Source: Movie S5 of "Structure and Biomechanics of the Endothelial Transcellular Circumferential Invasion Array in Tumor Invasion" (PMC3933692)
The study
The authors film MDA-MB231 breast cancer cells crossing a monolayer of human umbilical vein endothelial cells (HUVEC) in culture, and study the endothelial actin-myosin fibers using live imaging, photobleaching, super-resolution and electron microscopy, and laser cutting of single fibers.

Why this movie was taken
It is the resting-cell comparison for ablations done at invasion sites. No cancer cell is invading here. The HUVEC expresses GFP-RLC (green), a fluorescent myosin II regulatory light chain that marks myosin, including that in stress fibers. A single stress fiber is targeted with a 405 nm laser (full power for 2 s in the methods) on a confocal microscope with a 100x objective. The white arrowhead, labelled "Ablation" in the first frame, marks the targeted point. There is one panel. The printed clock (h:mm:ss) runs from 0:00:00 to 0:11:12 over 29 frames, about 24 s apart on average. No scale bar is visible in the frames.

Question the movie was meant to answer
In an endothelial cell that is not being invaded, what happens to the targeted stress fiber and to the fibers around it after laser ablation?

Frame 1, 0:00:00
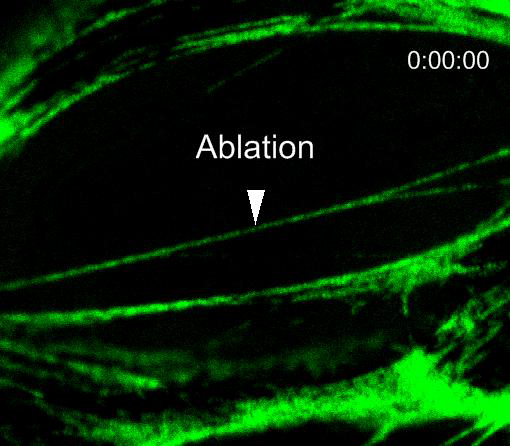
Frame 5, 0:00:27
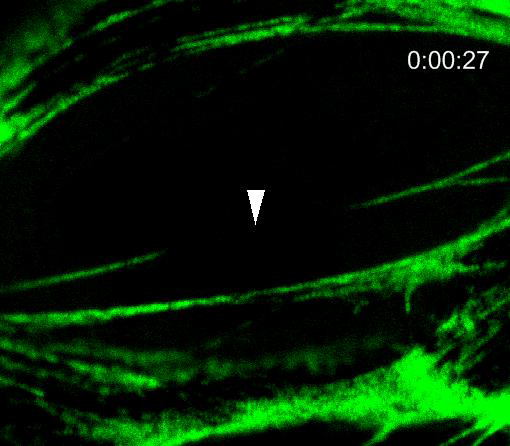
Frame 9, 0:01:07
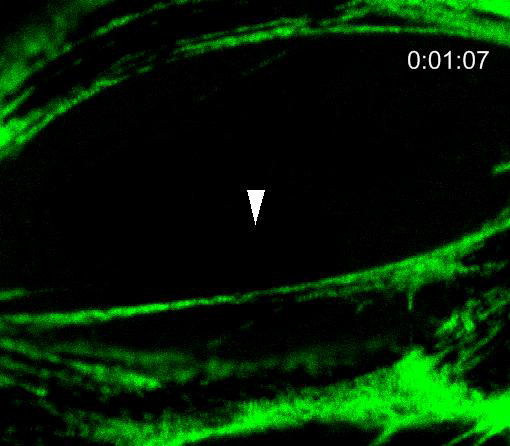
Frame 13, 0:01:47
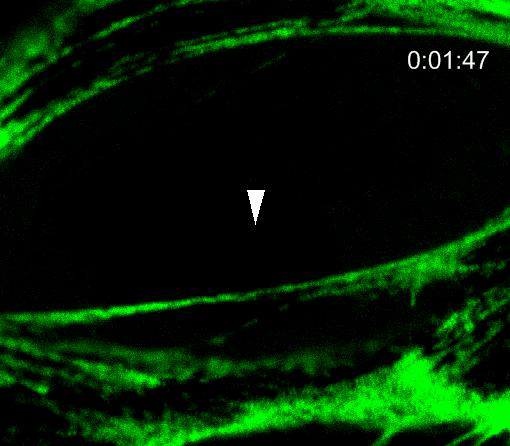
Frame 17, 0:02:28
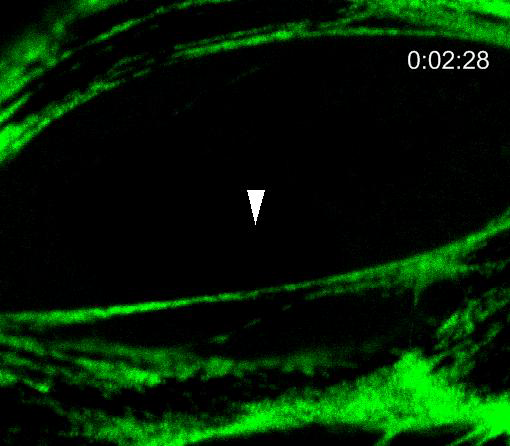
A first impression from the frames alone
Retraction looks like an early gap followed by a delayed second phase, not one decaying recoil. Seen: a sizeable gap is already present at 0:00:07, at most 5 s after the last intact frame. The tips then separate more slowly from 0:00:07 to 0:00:17, speed up to a maximum around 0:00:27-0:00:37, and slow again. The gap present by 0:00:07 opened at an average rate similar to the later peak, though part of it may be bleached or destroyed fiber. So 'accelerating from the start', as my notes put it, is incomplete: fast release, lull, then a second retraction may be the real sequence. Established: severed stress fibers are usually fitted by a monotonically slowing viscoelastic curve. Inference: the late phase needs contraction, progressive release of side tethers, or delayed failure of filaments the laser spared.

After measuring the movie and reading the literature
Cut fibre ends slow, then speed up
In the one resting blood-vessel cell filmed, the two ends of a laser-cut tension cable sprang apart, slowed for about ten seconds, and then sped up together before finally slowing, for a reason the movie cannot show.

The tests that would decide the cause, an actin label, faster imaging, myosin inhibition and repeat cuts in resting cells, cannot be run here. The pattern did not appear in the three other cuts of the paper (0 of 3), although those fibres are shorter, lie at invasion sites and are not matched controls. What follows describes one fibre.

A cut stress fibre is usually described as two springy ends that separate fast and steadily slow down. Here the gap between the tips was 77 px at 0:07 and widened at 4.2, then 7.3, then 10.6, then 8.7 px/s before slowing to 1.4 px/s. Three detection thresholds agree, and both stubs follow nearly the same course. A decaying curve with a free starting gap misses by 20-23 px with a systematic pattern; a sigmoid misses by 2-6 px.

The first reader worried that the early gap might be bleached fibre. About half is. Myosin puncta near the cut had moved 11 px on the left and 22 px on the right by 0:07, leaving about 35 px of missing label. So the fibre really opened at 6.6 px/s or more, slowed to about 4 px/s, and then sped up. The lull is one 10 s interval. The movie clock agrees with the figure labels, and the later speed-up is between equal steps. The right stub's fractional shortening rate runs 0.017, 0.007, 0.019, 0.037 per second; the early drop is weaker on the left, 0.008 to 0.006.

Shortening is spread along each stub, and myosin signal per length rises about 1.5-fold in the right stub as it shrinks to about a third. That fits active contraction, but about 45% of the signal there is also lost, so disassembly or defocus contributes. The delay is unexplained. I first read the straight alignment of the stubs, lost at the peak, as a sign of a hidden actin bridge. A recheck removed this: at mid-gap the lines miss by 5-8 px at 0:27 and by 0-3 px at 0:37. No bridge is visible. Yielding side attachments, a wound signal raising myosin activity, and drag that falls as the stub shortens all remain open.

The paper calls recoil immediate and viscoelastic, plots no retraction curve, and its kymograph runs across the fibre. The nearest study opened, PMC4559901, fits cuts to a Kelvin-Voigt rise and excludes those without a plateau. Delayed failure of stress fibres is known from spontaneous breaks (PMC3749209). What remains is a real but unreplicated time course.

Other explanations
1. Bleached gap plus one accelerating retraction, with no early fast phase: excluded as the sole cause since puncta moved 11 and 22 px by 0:07, but about half of the early gap is lost label.
2. Timing error for 0:07-0:17: the figure labels the 0:07 and 0:27 images 00:00 and 00:20, in agreement with the movie clock, but it is not an independent clock. About 10% for the lull. The later speed-up, 7.3 to 10.6 px/s, is between equal stamped 10 s steps.
3. Laser wound (calcium or Rho) gradually raising myosin activity: would explain synchrony; the upper rim shifts slowly later; no sensor or inhibitor. About 20%.
4. Side attachments giving way: early shortening is near uniform, against peeling from the tip back; on the right at 0:27-0:37 displacement drops from 50 to 26 px between x=400 and 430, so release near the fork is possible; a faint tail trails the left tip from 0:37. About 20%, part of the 40% for a constraint.
5. Disassembly from the cut end: puncta move with the tips to 0:37, so tip motion is mainly material; the 45% label loss counts for some disassembly or defocus. About 10% as main cause.
6. Unloaded contraction that speeds up as drag falls with length, without delayed failure: not excluded, about 15%; does not by itself give the early fast phase.

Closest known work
PMC4559901 (opened, passages), the nearest: single stress fibres cut by femtosecond laser, sampled every 2 s for 80 s, each fitted to a Kelvin-Voigt rise plus a destroyed length; fibres without a plateau by 80 s are excluded as depolymerising; discusses motor terms, filament drag and pinning. Same: destroyed length plus retraction over tens of seconds. Differs: no lull and late acceleration in the passages read. What is left as new is only that time course, in one fibre.
PMC3749209 (opened, passages): spontaneous strain sites in fibroblast stress fibres, some ending in catastrophic break with rapid retraction. Same: delayed failure is a known kind of event. Differs: no laser, no stub kinetics.
PMC4812326 (opened, passages): pulling on stress fibres in cells, viscoelastic model with a motor term; not severing recoil.
PMC7877910 (opened, passages): cortical stress fibres, no matching kinetics in the passages.
PMC1440757 (Kumar 2006) could not be opened. Fast elastic plus slower contractile models (Stachowiak and O'Shaughnessy; Colombelli; Russell) are recalled only, unchecked.

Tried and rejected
Alignment of the stubs as a sign of a tension-bearing bridge: withdrawn, since the result depends on where it is measured. Residual fluorescent link: none above background, but blacks are clipped so the null is weak. High-gain search for a side tether: faint fragments below the fibre before the cut and a faint left tail later, not continuous. Tip threshold 45 rejected. Puncta matches on the left stub after 0:27 were inconsistent and not used. S3 cut 2 left tip unreliable above the lowest threshold. Ten literature searches, mostly returning unrelated papers; absence from print is therefore weakly tested.

